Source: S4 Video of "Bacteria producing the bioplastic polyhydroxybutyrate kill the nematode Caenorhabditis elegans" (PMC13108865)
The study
The authors feed the nematode Caenorhabditis elegans different bacteria, with or without added metabolites, and examine how bacteria that make the storage polymer polyhydroxybutyrate (PHB) affect the physiology of the animal, including its gut.

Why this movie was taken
It is one of four calcium-sensor videos, covering wild-type and nuc-1 mutant animals, each on Comamonas or PHB-producing Comamonas. This one is a nuc-1 mutant (nuc-1 encodes a DNase II homolog; allele not stated) on PHB-producing Comamonas. For these recordings, L4 animals were moved to Comamonas with 75 mM lactate the day before, then filmed as young adults moving freely on a thin bacterial lawn. The intestine expresses the calcium sensor GCaMP6 (brighter when calcium rises). Intestinal calcium signals drive the defecation motor program. Single panel: brightfield in grey, with a green overlay that is presumably GCaMP (not labelled). Recordings were 5 min at 15 frames per second; the playback speed of this file is not stated. No clock or scale bar is visible in the frames supplied.

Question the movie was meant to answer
In a nuc-1 mutant on this diet, does the intestinal calcium signal change over time, and if so when and where along the body?

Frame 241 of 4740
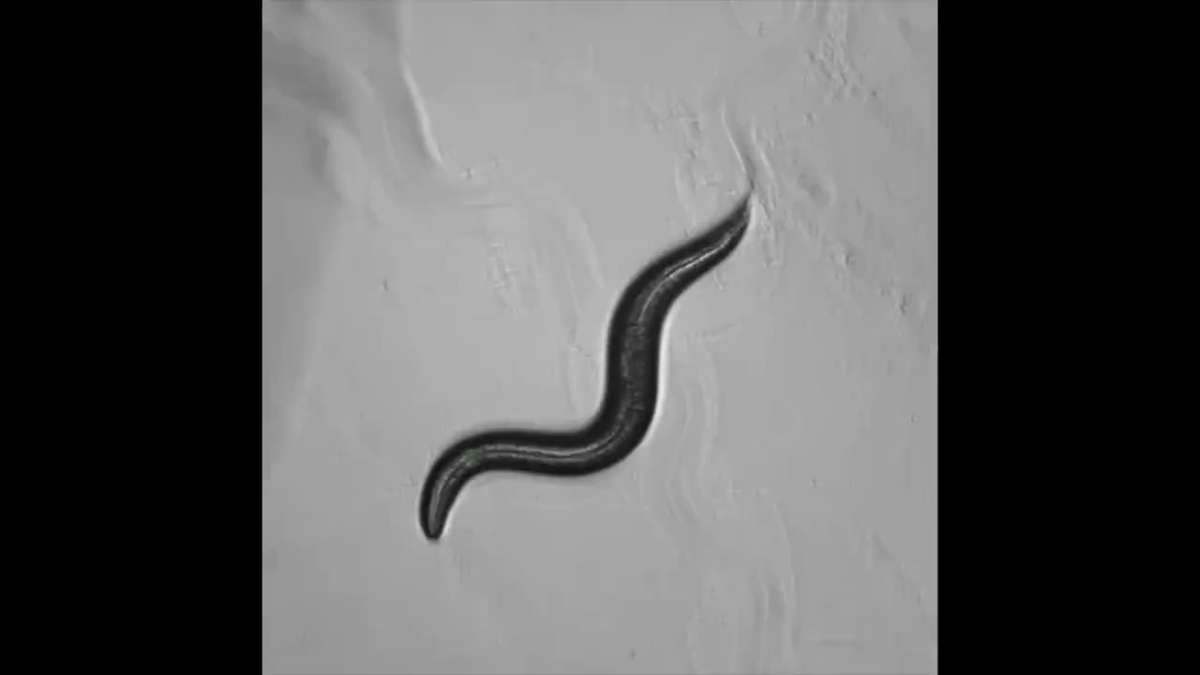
The intestine of this young adult is a tube of 20 epithelial cells running from the pharynx to the rectum, and it acts as its own pacemaker. In well-fed wild-type worms, IP3 receptors release stored calcium about every 45–60 s. The rise usually begins in the most posterior cells and spreads forward through gap junctions. Protons released by the gut then make the posterior body muscles contract, and a secreted peptide, NLP-40, activates the neurons that drive expulsion. GCaMP6 should report each calcium rise, so the recording tests whether this rhythm and its direction persist without normal NUC-1, a nuclease known to degrade DNA from dead cells and ingested bacteria, on PHB-producing food.

At this moment the intestine appears to be between calcium rises. The tapered tail shows no detectable signal, and the only signal is a faint patch a short way behind the blunt head, where the pharynx should meet the first intestinal cells. That patch could be resting sensor signal, stronger expression there, or a small local rise; one frame cannot separate these. A dark gut could also hide weak signal elsewhere. The body holds smooth, crawling-type bends with no obvious posterior shortening, which gives no sign of a defecation contraction.

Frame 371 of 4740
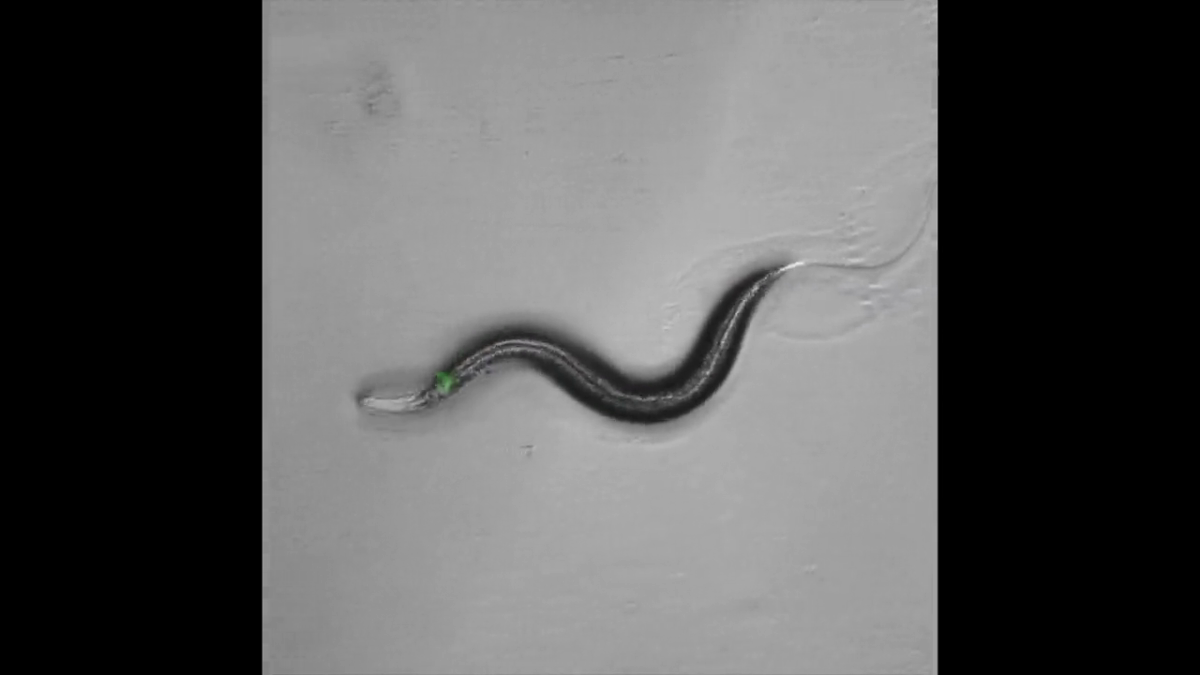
The most anterior intestinal cells, just behind the pharynx, probably raise their calcium over this interval while the rest of the gut stays quiet. GCaMP there climbs gradually from a faint patch to a compact, distinct spot, about 9 s if each file frame is a recorded one. That weakens the earlier idea of a purely steady resting signal, though strong local expression could still explain why only these cells show. The head and neck look clearer in the last frames, so part of the late gain may be optical, but the patch had already brightened while the body around it was still dark.

This does not look like the normal defecation wave, which starts in the posterior cells and reaches the front within seconds. The tail gut shows no detectable rise, though dark tissue could hide a weak one. The body wall muscles keep producing forward crawling waves, with no clear posterior contraction. A local anterior rise, uncoupled from the posterior pacemaker, is possible but unproven.

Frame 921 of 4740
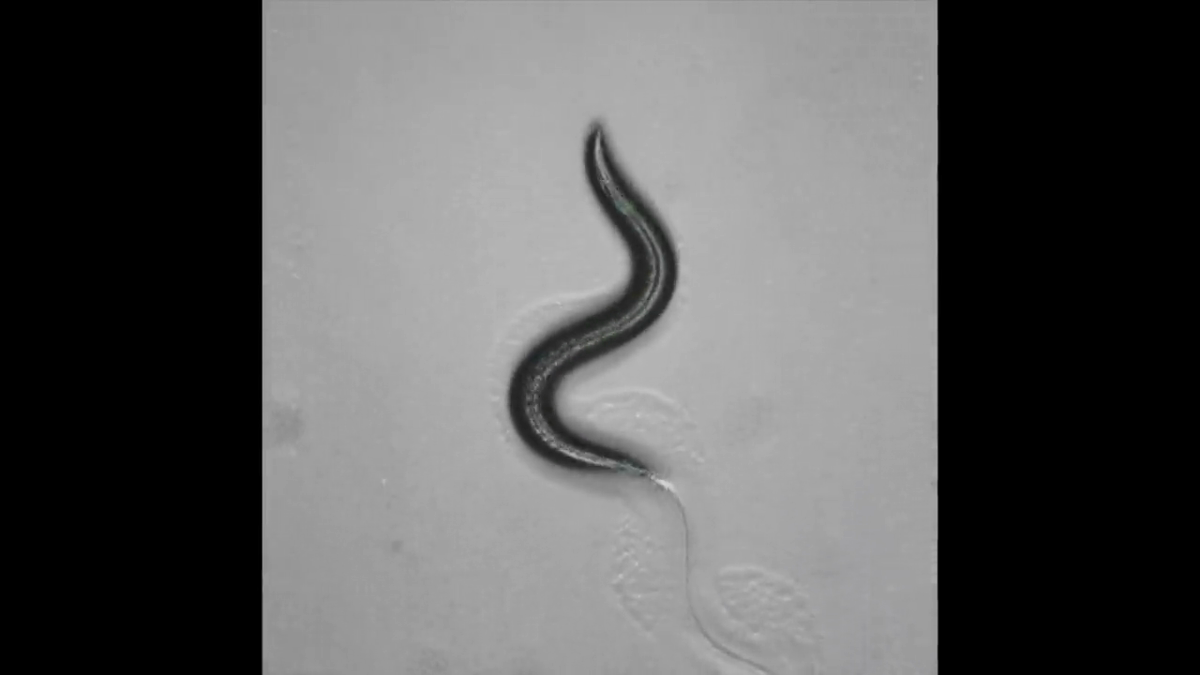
The pacemaker cells of the posterior intestine fire a large calcium rise, so this nuc-1 mutant on PHB-producing food can still produce one. The first-ring cells stay bright first while the tail gut is silent. Then, in about half a second at the recorded rate, GCaMP lights the posterior gut, roughly the last 35–40% of the body, strongest near the tail, and the first ring steps up with it to its own peak. Brightness at both ends halves in about 6–7 s and is almost gone by 11–12 s.

This shared peak and fall argues against my suggestion of an anterior rise uncoupled from the posterior pacemaker. The slow anterior build-up may be calcium climbing before the spike, made visible by strong sensor expression there. The posterior gut fills too fast to show a direction of travel. The middle gut shows no detectable rise, because the wave weakened, the sensor is weak there, or dark tissue hides it.

The body behind the first ring shortens only slightly in the first 2 s, so a posterior contraction is weak at best. About 5 s after onset the whole animal draws in by some 9%, its head included, and a fresh looped mark appears behind the tail. This fits the anterior contraction and expulsion steps of the defecation program, although gut contents are not seen leaving.

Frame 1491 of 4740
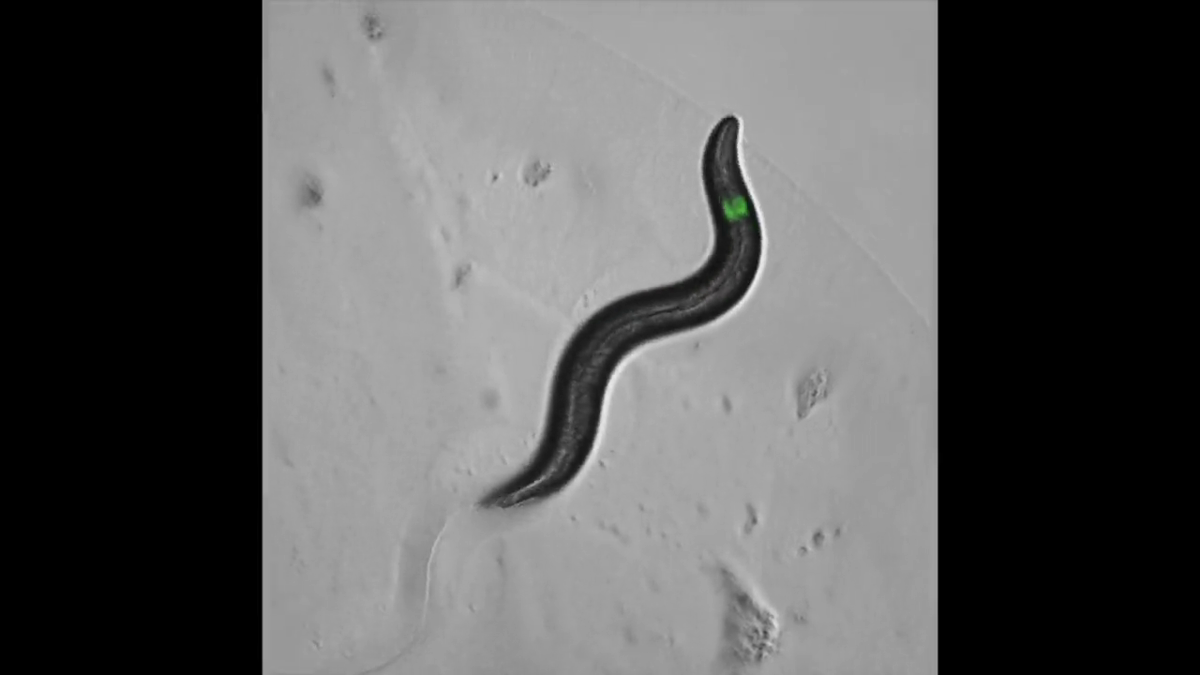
The most anterior intestinal cells build up calcium again after the last spike, while the rest of the gut stays quiet. GCaMP there is nearly dark at first, then climbs steadily over about 30 s at the recorded rate. It ends as a bright, two-lobed spot, probably cells of the four-cell first ring on either side of the lumen. This second slow climb from a low point supports the idea of a ramp between spikes and makes constant expression alone an unlikely explanation. A focus shift may add some late brightness.

The ramp could reflect calcium stores refilling and slow entry across the membrane before IP3 receptors fire, but that is a guess. The posterior pacemaker cells show no detectable rise, and the uninterrupted anterior climb argues against a missed spike. Roughly 50 s have passed since the last peak, still within the wild-type interval, so the rhythm is not yet demonstrably slow. The body wall muscles keep driving crawling bends, with no clear posterior contraction.

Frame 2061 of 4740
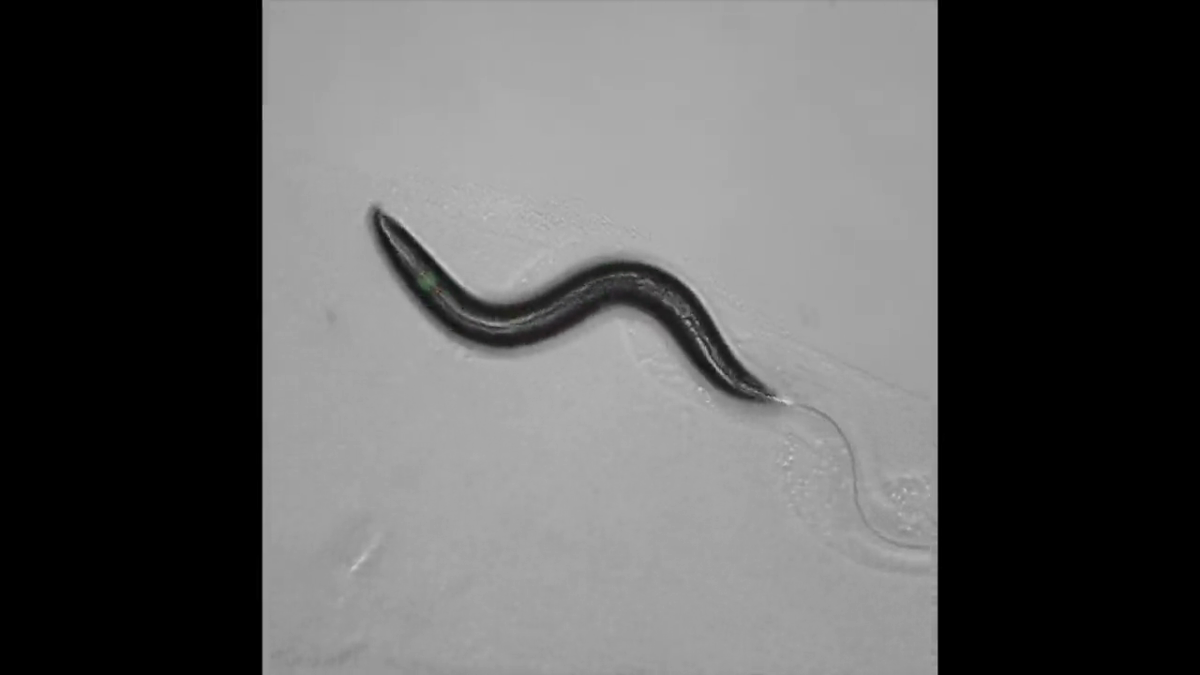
The posterior pacemaker fires a second large calcium rise, so this animal's rhythm repeats, about 60 s after the first onset. That is at the long end of the usual wild-type interval and gives no evidence of a stalled pacemaker. The first-ring cells are still bright and the tail gut silent until a trace of GCaMP appears near the tail, while the first ring is already stepping higher. About half a second later the whole posterior gut is lit, strongest near the tail and fading toward mid-body. This order suggests that the posterior rise starts in the hindmost cells. Both ends halve in about 6–7 s and are almost dark by 11–12 s; focus shifts may exaggerate the drop.

The two ends again rise and fall as one cycle. Because the first ring steps up no later than the tail, the movie does not show a wave arriving there from behind. The middle gut again shows no signal, which could mean weak propagation, little sensor or light-absorbing tissue. The first-ring cells reappear about 20 s after the spike, consistent with another ramp.

The body shortens slightly in the first 2 s and more strongly, probably by about 10%, near 5 s, when a looped mark appears behind the tail. A weak posterior contraction followed by anterior contraction and expulsion would explain this, though a sharp head bend makes the length less certain. The animal then turns and crawls away.

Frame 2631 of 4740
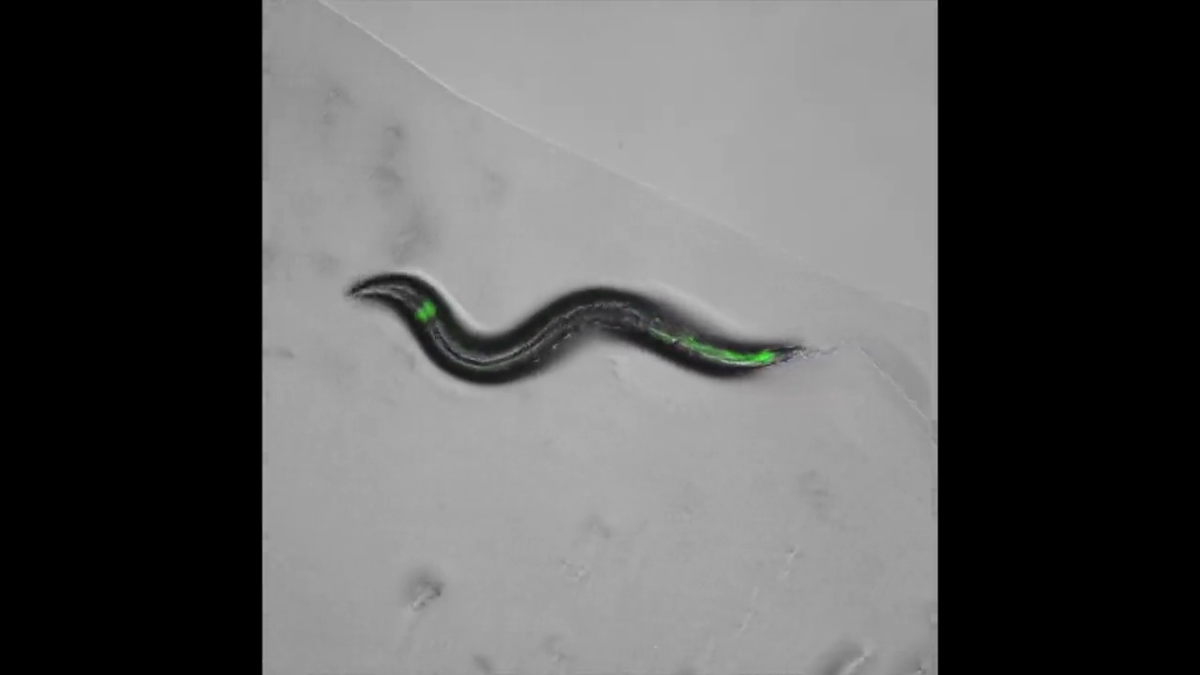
The posterior pacemaker fires a third large calcium rise, about 60 s after the second onset, matching the previous interval. Two equal intervals suggest that calcium release and recovery stay regular in this nuc-1 mutant on PHB-producing food, at the slow end of the usual wild-type period.

The first-ring cells again ramp, this time in steps: GCaMP stays faint for more than 10 s, climbs over about 6 s to two bright lobes, then levels while the tail gut stays silent. The posterior cells then light within about 1 s. In the earliest moment the hindmost cells are already near their peak while those farther forward are well short of theirs, which supports a rise that starts at the tail and fills forward. This contrast fits slow anterior calcium accumulation followed by rapid posterior release, probably through IP3 receptors. The first ring is already high and steps up at about the same time, so it cannot show whether a wave has arrived from behind. The middle gut shows no rise. By the end of the interval, about 6 s after onset, the posterior signal is falling and breaks into patchy streaks toward mid-body.

The body shortens by about 5% near 2 s and again near 5 s, when irregular material appears just behind the tail. Weak posterior contraction and then expulsion would fit this, but the changes are small.

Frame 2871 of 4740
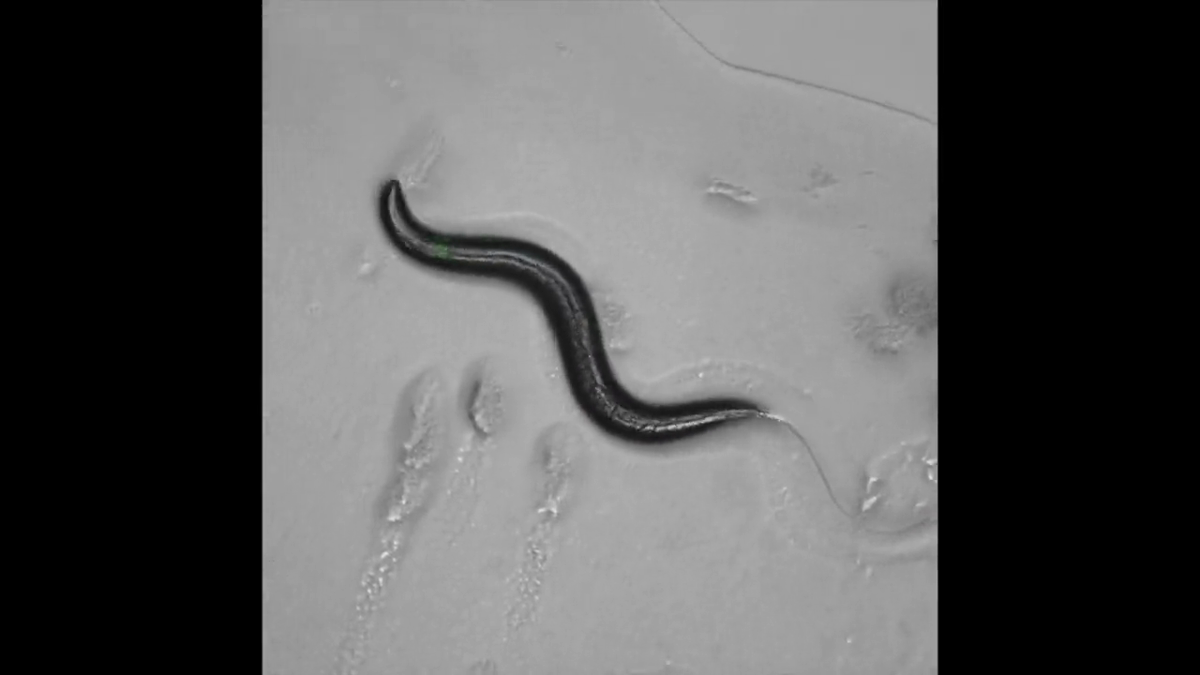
The intestine recovers from the third spike as its cells clear calcium from the cytosol, quickly at both ends. Within about 3 s at the recorded rate, GCaMP has dimmed in the first ring and, in the posterior gut, has drawn back to a short stretch near the tail. By about 8 s the tail cells show no detectable signal, and the first ring is only faint. IP3 receptors probably close while SERCA pumps refill the stores, as known from other work on this rhythm.

The posterior signal disappears first toward mid-body and last near the tail. Those forward cells also rose least during the spike, so they would drop below detection first even if every cell recovered at the same rate. The order of fading therefore reports the size of the rise in each region rather than the direction of a wave.

The tail gut then stays quiet. The first ring looks slightly brighter at the end, perhaps starting another ramp about 20 s after the spike, but the gain is close to flicker. At the start, irregular material still trails just behind the tail and the body is returning to full length, which fits the end of a defecation step; no new contraction follows.

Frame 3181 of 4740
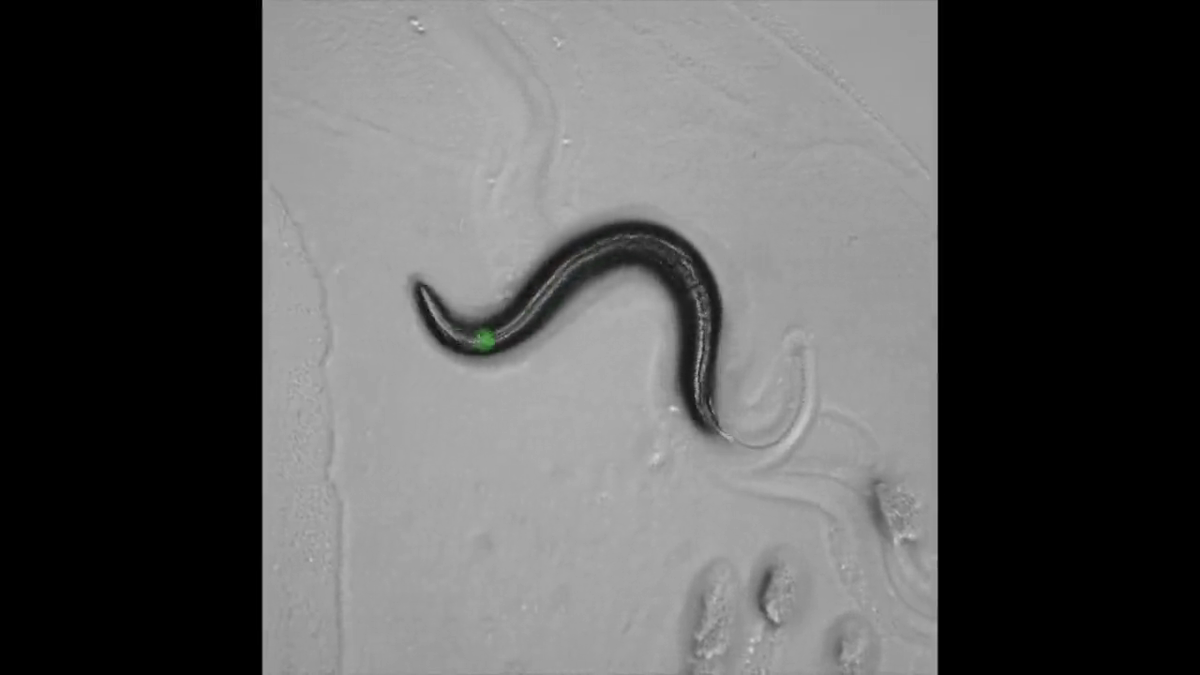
The first-ring cells begin another slow calcium climb, confirming that the slight brightening in the last note was its start. From the faint level after the third spike, GCaMP there rises over about 20 s at the recorded rate to a bright, compact spot. Most of the gain comes in the first half, and the signal stays high as the animal changes posture, so focus alone is unlikely to explain it. The posterior pacemaker cells show no detectable rise. About 42 s have passed since the third peak, so on the earlier 60 s rhythm this silence is expected. The front of the gut is probably in the slow, store-refilling phase while the tail cells remain below the threshold for IP3 receptor release.

Meanwhile, the animal's head crosses what is probably the lawn edge, then the animal backs up and turns away. Wild-type worms often reverse at such borders, and the anterior ramp continues through the manoeuvre, so the gut's cycle seems independent of crawling direction.

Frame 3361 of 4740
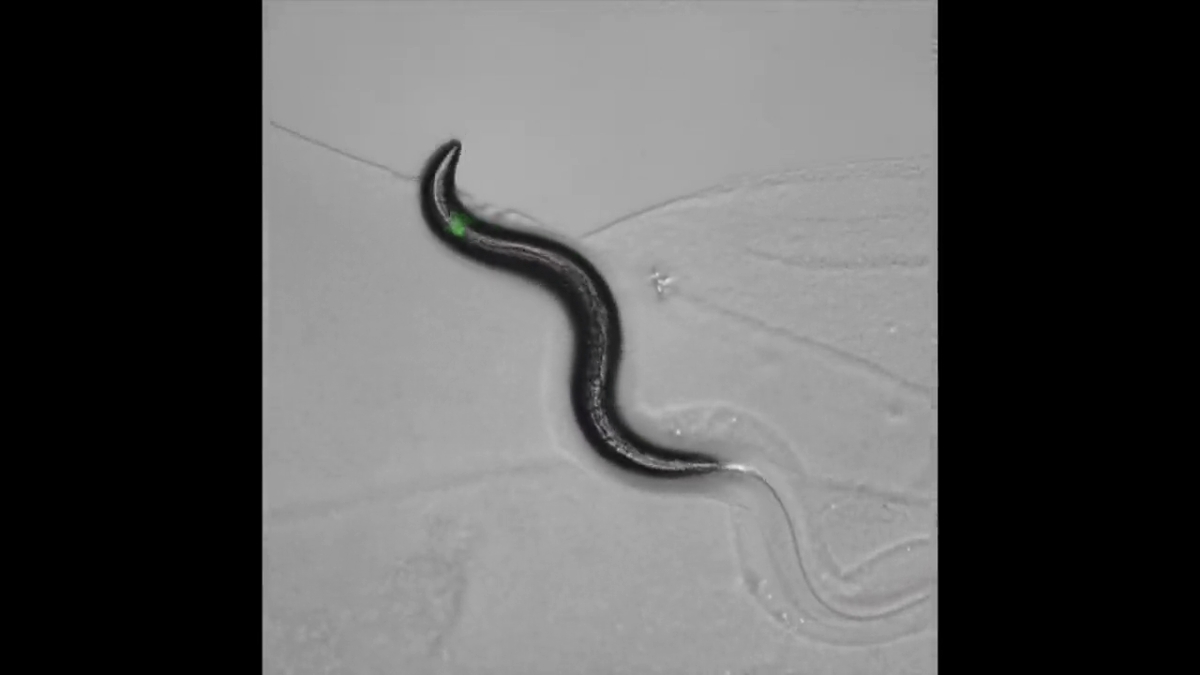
The first-ring cells hold their calcium high while the posterior pacemaker still waits. Over these 12 s or so at the recorded rate, GCaMP just behind the pharynx stays bright and compact, with no change beyond flicker, so the slow climb has levelled into a plateau. The cells may be balancing calcium entry and leak against pumping, although a saturated sensor or display could hide further rise. If the plateau is real, anterior calcium does not trigger the spike simply by reaching this level, and something else, probably IP3 receptor readiness in the tail cells, sets the timing.

The posterior and middle gut show no detectable rise. About 53 s have passed since the third peak, so on this animal's 60 s rhythm the next spike is not yet due. The body wall muscles drive steady forward crawling past the earlier border to another, with no posterior contraction, and the anterior plateau persists throughout.

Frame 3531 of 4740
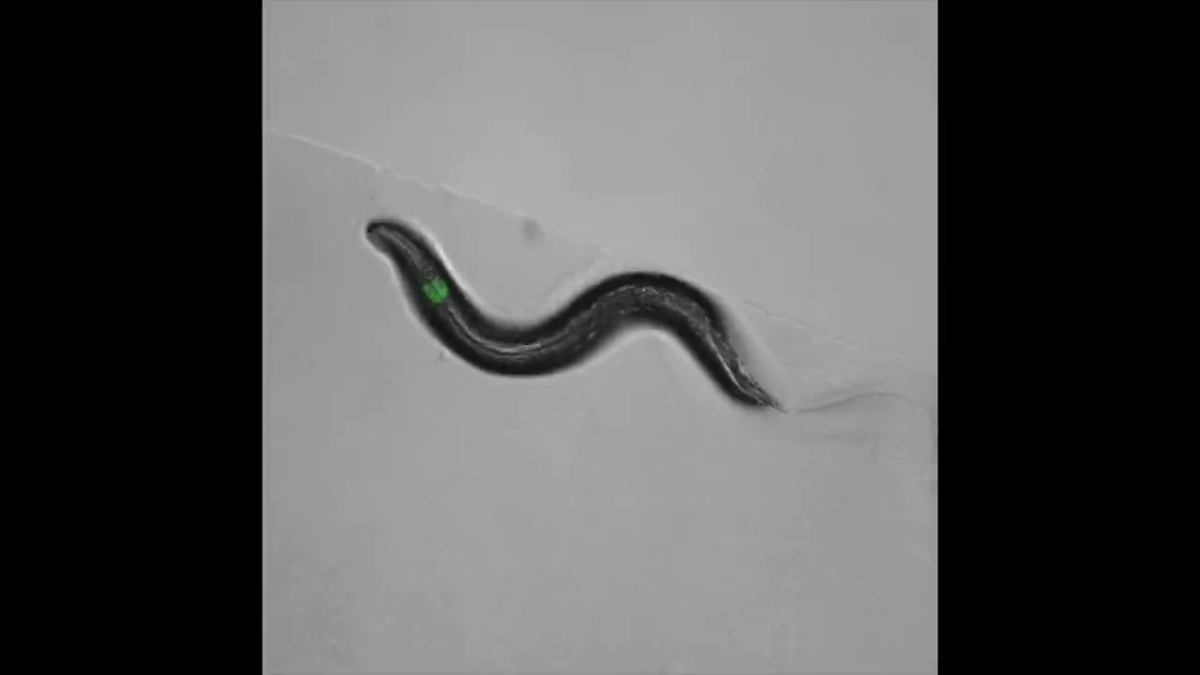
The gut is still in the waiting phase, with calcium high in the first-ring cells and no detectable rise in the posterior pacemaker. Over these 11 s or so at the recorded rate, GCaMP behind the pharynx stays bright through several changes of bend. Its two lobes separate clearly at the end, but the focus shifts there too, so this need not mean more calcium.

The plateau has now lasted over 20 s, which strengthens the view that high anterior calcium alone does not trigger the posterior spike. The tail cells may still be recovering their IP3 receptors or refilling their stores. About 65 s have passed since the third peak, so the next spike is already some 5 s late on the 60 s rhythm. The delay is small beside the cycle, and one late beat does not yet mean that the pacemaker has stalled.

The animal draws its head back from the straight border and crawls alongside it, with no clear posterior contraction.

